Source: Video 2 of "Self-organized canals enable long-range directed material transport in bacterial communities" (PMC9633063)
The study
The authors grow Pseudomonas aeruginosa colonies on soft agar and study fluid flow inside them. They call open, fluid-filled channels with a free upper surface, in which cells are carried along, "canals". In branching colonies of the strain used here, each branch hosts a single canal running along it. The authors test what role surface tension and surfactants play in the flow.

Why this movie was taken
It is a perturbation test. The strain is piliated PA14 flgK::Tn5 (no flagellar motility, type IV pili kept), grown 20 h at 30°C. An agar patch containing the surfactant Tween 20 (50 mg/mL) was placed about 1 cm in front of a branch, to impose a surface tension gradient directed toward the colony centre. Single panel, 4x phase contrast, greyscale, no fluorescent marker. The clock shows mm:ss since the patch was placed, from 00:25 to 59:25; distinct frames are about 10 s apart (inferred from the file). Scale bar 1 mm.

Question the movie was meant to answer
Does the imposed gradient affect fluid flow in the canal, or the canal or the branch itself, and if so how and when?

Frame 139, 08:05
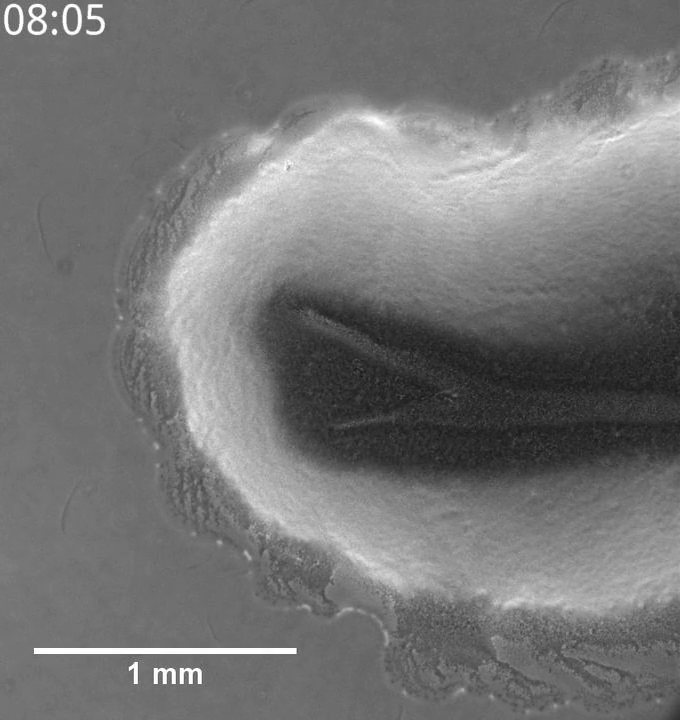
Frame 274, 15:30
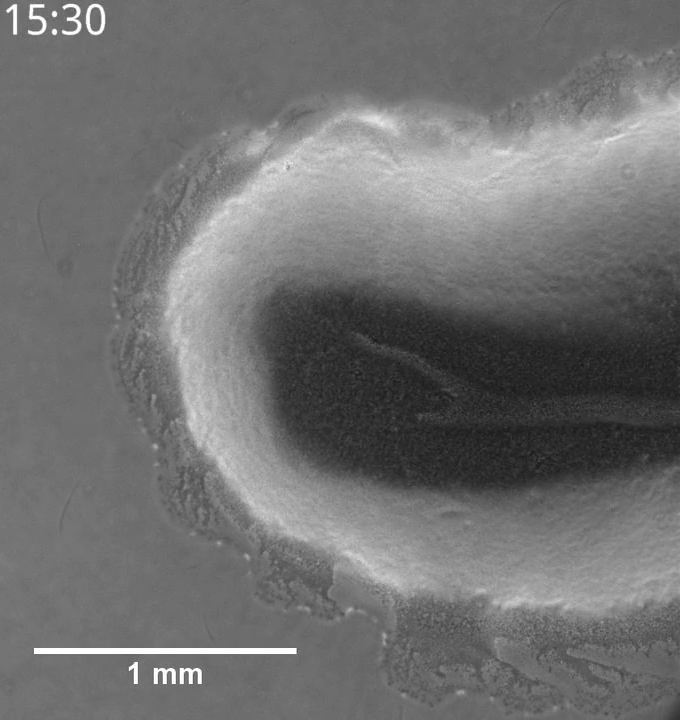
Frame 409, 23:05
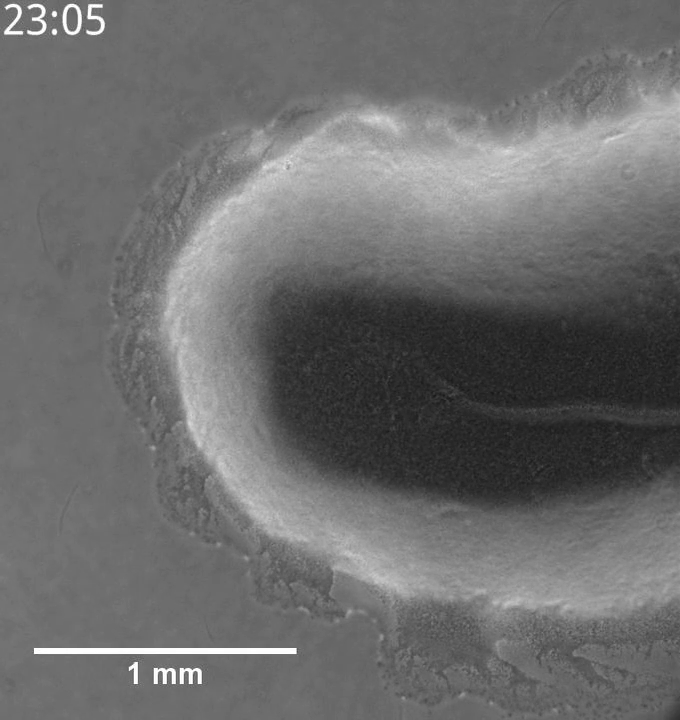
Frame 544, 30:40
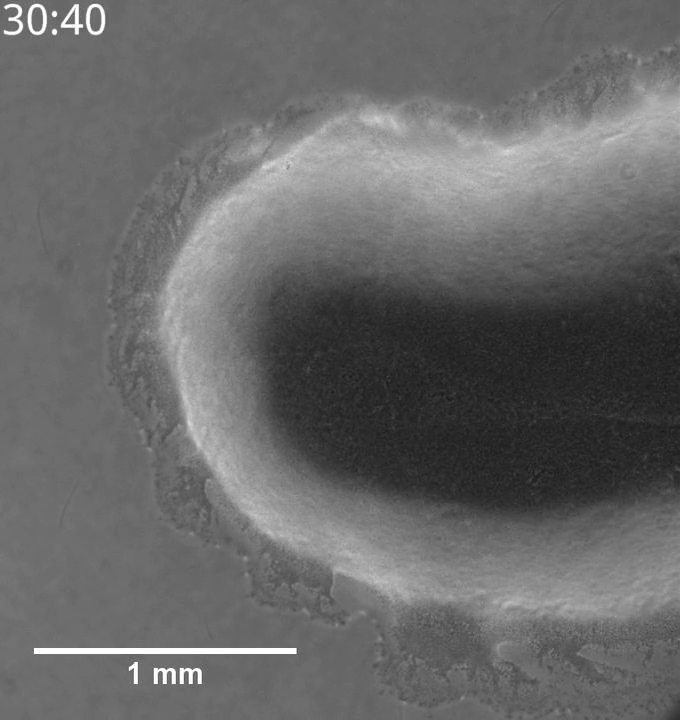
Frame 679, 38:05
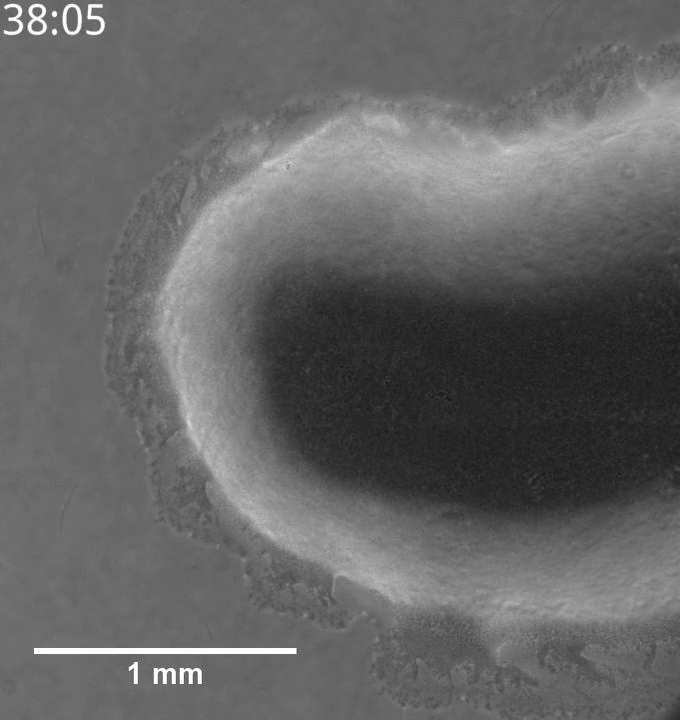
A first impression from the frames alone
Regular train of tipward fronts over a bed that does not move. Seen: thin curved or scalloped edges enter from the colony side about every 7-8 min and travel tipward at about 4-8 µm/s, from the first minutes to the end, while clumps in the core keep their positions. They continue for about 25 min after the canal is gone, so an open canal is not needed. The background describes steady canal transport and no rhythm. Inference: a repeated source upstream sends out either film-thickness steps or waves of cell activity (pilus-driven contraction, alignment or density). A period of minutes is far shorter than the division time, so growth alone is unlikely to set it. Similar edges in a separate untreated branch suggest that Tween does not create them.

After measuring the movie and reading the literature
Regular waves sweep toward a bacterial branch tip
In one bacterial colony branch, a thin wave swept toward the tip about every eight minutes, before and after its fluid channel disappeared; it is most likely, but not shown to be, the pilus-powered colony wave already described in this species.

The movie was made to show an opposing surfactant gradient stopping a canal. It also shows, unremarked, a travelling rhythm in the dense cell layer of this one branch. Thin, scalloped fronts enter from the colony side and sweep to the tip; kymographs show them as oblique lines, broken near the canal early on and clean after about 30 min. On reaching the sloping inner bank they make it brighten abruptly and then fade. On the upper bank seven successive rises are 7.6 min apart with a spread of 0.2 min; near the tip four rises are 8.2 min apart, with none clear before 27 min. The lower right bank is less regular. Bare agar has no such rhythm, and guided tracking favours the tipward direction in 15 of 15 core windows but not on agar. Speeds are 3.4-5.9 µm/s, with slight slowing. Two unguided detectors failed to recover these visible fronts and are not used. The first reader's observation stands, with a correction: the bed is nearly, not perfectly, still, with two patches moving roughly 1-2 µm around front passage.

An open canal is not needed: after it vanishes at about 30 min, four of four expected rises follow. Tween is unlikely to create the fronts, since arc-shaped edges appear in a few frames of an untreated branch, but five-minute sampling hides period and direction, and the rhythm itself is seen in no other movie.

The cause is untested here. The pattern fits a relaxation-oscillator wave in a cohesive layer whose cells stay in place. PMC13299615 describes sharp travelling lines in Pseudomonas biofilms, period 2-7 min, with comparable waves in PA14 that pilB and pilA mutations abolish and a flagellar mutation does not. It credits pili-driven spiral waves in P. aeruginosa to a 2024 Nature Physics paper that I could not open. The present strain lacks flagella and keeps pili, so I infer pilus-driven waves at about 0.75. Pulsed film or surfactant delivery is the main rival, weakened by persistence after canal closure but not excluded.

The source text passages and figures examined do not mention the fronts. What remains new is context: tipward waves beside a canal and outlasting it. In P. nitroreducens they run edge to centre, set by frequency gradients, so the direction here hints at a colony-side pacemaker outside the field. An apparent push of the branch edge did not survive better measures. Time lapses of flgK and flgK pilA branches, with and without Tween, every 10 s would settle it.

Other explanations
1. Pulsed fluid or surfactant delivery (film-thickness steps, Marangoni fronts): about 0.15. For: bank brightness changes at each arrival and phase contrast cannot separate height from packing. Against: fronts continue after the canal closes; cusped lines move through almost stationary texture.
2. Created by Tween: about 0.04. For: the only densely sampled movie is treated; the untreated evidence is a few frames. Against: those edges, and fronts come from the side away from the patch. Tween could still tune period or direction; untested.
3. Instrument or encoding cycle: about 0.01. Against: oblique travelling lines, position-dependent arrival, no agar rhythm; whole-image jumps occur only at sampled frames 124, 249, 374, 499, about 14 min apart.
4. Growth, metabolic or electrical wave: about 0.05. Against: minutes-long period for growth; nothing in the movie reports metabolic or electrical signals, so these are not tested.

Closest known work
PMC13299615 (opened): nearest opened paper; P. nitroreducens biofilms and, more weakly, PA14. Same: minute-scale period, sharp travelling lines on a layer of attached cells, independence from flagella; pilB and pilA mutations abolish PA14 waves; periods lengthen with age. Different: colony type and NGM medium, edge-to-centre direction, no canals, no Tween. Left as new: tipward waves in a canal-bearing branch, outlasting the canal.
Liu, Li, Wang, Wu 2024, 'Emergence of large-scale mechanical spiral waves in bacterial living matter', Nature Physics: known only through PMC13299615; no PMC copy found, NOT opened, so it may already show this setting. Author surnames overlap the source paper's list.
PMC9629828 (Insight on the source paper; search extract only, not opened): canals, no waves in that extract.

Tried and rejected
Branch edge advancing in steps with each wave: a half-maximum edge measure suggested speed peaks after arrivals, but brightness-independent edge centroids and texture registration did not reproduce it (velocity autocorrelation -0.17 to 0.21); rejected. Unguided detection went against an automatic confirmation: slant-stack found at most 3 peaks per line and often preferred the wrong direction, and unguided ridge search found none of the later fronts. Both miss fronts plain in the kymographs (changing slope; early canal motion inflates thresholds), so they fail their positive control and their nulls do not count; confirmation rests on kymographs, bank autocorrelation and guided tracking. Single-point front detection was also incomplete. A first registration script crashed.

